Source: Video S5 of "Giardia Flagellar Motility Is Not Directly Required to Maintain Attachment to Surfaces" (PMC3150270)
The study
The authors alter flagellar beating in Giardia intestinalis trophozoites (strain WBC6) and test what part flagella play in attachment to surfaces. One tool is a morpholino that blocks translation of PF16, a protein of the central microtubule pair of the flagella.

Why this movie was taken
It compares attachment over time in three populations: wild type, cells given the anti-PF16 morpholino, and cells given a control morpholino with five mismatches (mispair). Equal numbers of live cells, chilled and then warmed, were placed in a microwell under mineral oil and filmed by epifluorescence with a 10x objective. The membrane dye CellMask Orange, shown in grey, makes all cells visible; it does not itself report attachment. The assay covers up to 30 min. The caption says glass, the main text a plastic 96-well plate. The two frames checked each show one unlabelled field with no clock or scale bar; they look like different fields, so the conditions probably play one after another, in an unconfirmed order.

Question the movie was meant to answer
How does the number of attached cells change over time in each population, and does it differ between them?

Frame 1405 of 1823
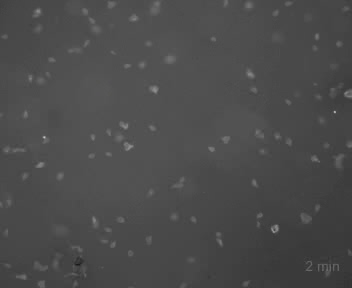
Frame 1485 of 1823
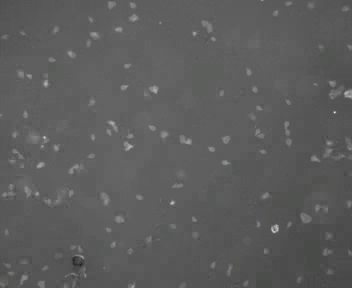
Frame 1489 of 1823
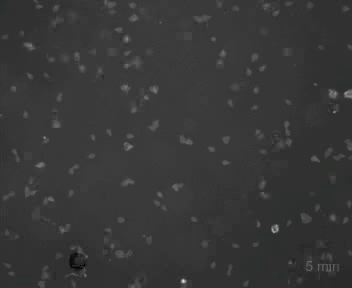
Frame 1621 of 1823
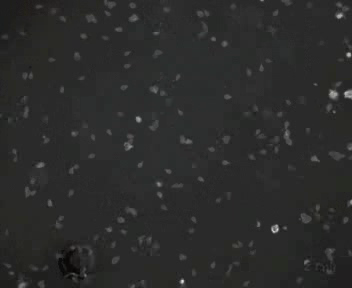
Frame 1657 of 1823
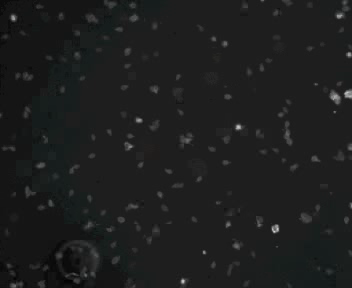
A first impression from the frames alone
Knockdown levels off earlier as well as lower, which simple slow delivery does not predict. Frames, from the counts in the notes: the knockdown stops gaining at about 135-150 cells by about 5 min. The mispair control grows until about 12 min (to about 300) and wild type until at least 10 min (to about 500). Established kinetics: if PF16 loss only slowed arrival from a large common pool, filling should be slower but continue longer. An early, low plateau instead suggests a small competent pool that runs out, or newcomers leaving as fast as they come. Settled knockdown cells stay about as well as control cells, so a general rise in detachment is unlikely. Inference: the knockdown may be a mosaic, in which cells with enough residual PF16 settle within minutes and the rest visit without converting.

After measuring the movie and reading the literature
Early low plateau: one field, not replicates
In 1 filmed field, Giardia with weakened flagella stop accumulating on the surface earlier and at a lower number than in 1 field of each control, but the paper's own triplicate counts rise for the full 30 minutes, and nothing here shows that a small able subpopulation is the cause.

The tests that would settle the cause (PF16 or beating in attached and suspended cells, re-chilling, replicate fields of matched density) cannot be run on this film, and the one replicate data set, Figure 5, goes against the finding.

What is seen comes from 1 field per population. In-focus knockdown cells rise from 96 at 2 min to 139 at 5 min and are 140 at 10 min. Mispair cells rise from 188 at 5 min to 279 at 10 min, wild type from 283 to 464. The 10-to-5-min ratio is 1.01 in the knockdown against 1.48 and 1.64, and one shared filling rate fails up to 12 min (p<0.001, or 0.03-0.04 if each clock may be wrong by about a minute). Over 30 min with free clocks the difference disappears (p = 0.54-0.57). The stop is not complete: stationary cells grow from 110 at 5 min to 136 at 30 min. So the observation holds for this field, with those limits. The last part of the clip is a held still, and the 1-min clip is another field or focus; neither was used in the tests.

The first reader proposed that a small set of capable cells settles at once and runs out. Apparent newcomers speak against running out: from 12 to 20 min I matched 28 lost and 28 new of 126 knockdown cells, and 72 of 136 stationary cells at 30 min lie where none was detected at 5 min. Sliding and missed detections inflate this. Retention matches mispair from 5 to 30 min (0.59 v 0.60) but is lower from 12 to 30 min (0.67 v 0.73), so a modest rise in loss is not excluded. No PF16 or beat signal is present, so a mosaic is untested, though the paper's 71% of slowed cells makes a mixed population likely.

The low ceiling is weak evidence for PF16. The mispair ceiling is 0.56 of wild type and the knockdown 0.53 of mispair, so an equal drop occurs without PF16-specific knockdown. A thinner field explains the low number but not the early stop; that remains unexplained here.

Figure 5, in triplicate, has the knockdown filling slowest: 0.46 of its final count at 5 min and 0.77 at 25 min, the first reader's own refuting result. It scales each strain to its endpoint, hiding the low level that the legend mentions. Legend ('similar kinetics') and text ('took longer') disagree.

My reading (inference, about 50%) is that the early plateau belongs to this field. Sorting by residual protein is already described for Giardia disc and actin proteins (PMC8986099).

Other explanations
1. Mosaic: cells with residual PF16 settle within minutes, the rest visit only; about 0.17. Needed tests (PF16 or beat in attached v suspended cells; re-chill and retest) cannot be run here. For: it predicts low and early, and this field is both; the paper reports slowed beat in 71% of cells at 24 h and a PF16 ratio of 0.35 on the blot, so a mixed population is likely. Against: Figure 5 rises to 30 min, the first reader's own refuting condition; apparent newcomers continue after 5 min.
2. Slower delivery from a common pool (the authors' reading); about 0.13 for this field, but the better reading of Figure 5 (half-time about 7 min v 4.6 mispair and 3.3 wild type). Against: here filling is not slower (k 0.38±0.06 v 0.26±0.03 stationary).
3. Raised loss that balances arrivals early; about 0.12. It too predicts low and early. For: 12-to-30-min retention 0.67 v 0.73; fewer knockdown cells resist centrifugation (Figure 4A). Against: 5-to-12 (0.70 v 0.71), 12-to-20 (0.78 v 0.76) and 5-to-30 min (0.59 v 0.60) retention match mispair; under shear, knockdown equals mispair (Figure 4C).
4. Counting or clock artefact alone; about 0.08. Compression, dimming and held stills alter late control counts and a free clock removes the rate difference over 30 min (p = 0.54-0.57), but they cannot make the gap at 10-12 min (140-149 v 279-281).

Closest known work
Nearest: PMC3150270 (source, opened): same assay; reports fewer attached cells and slower normalised filling. Differs: no early plateau, no sorting of cells by PF16 level.
PMC8986099 (DAAP1 and actin in Giardia, opened): unattached knockdown cells have less target protein than attached ones (actin morpholino, DAAP1 CRISPRi), the same kind of sorting the mosaic proposes. Differs: disc and actin proteins, not flagella; no filling time course in the passages read.
PMC11151923 (review of Giardia genetic tools, opened): knockdown phenotype varies between cells; morpholino penetrance above 60%. Differs: no attachment kinetics in the passages read.
PMC3439489 and PMC9089883 appeared in searches; not opened.
Left as new: only the early levelling in 1 field, which the triplicate figure does not show.

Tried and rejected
- First counts from clip medians suggested the knockdown rises to 158-175 at 30 min; withdrawn: most of that stretch is a held still, and a check counted bubble edges.
- My earlier judgement that the difference was only about 1.5 sigma; replaced by the direct test in a check, which is stronger up to 12 min and absent over 30 min with free clocks.
- Lower density as a full explanation: it does not by itself give an earlier plateau.
- Different magnification: rejected, similar cell size.
- Moving cells as a measure of cells still suspended: knockdown 37-54 per clip, 2-25 min, no steady decline; block artefacts make it too rough to use.
- Wild-type exchange after 10 min: crowding raises chance matches to 0.13-0.16.
- First background-subtraction run printed nothing.

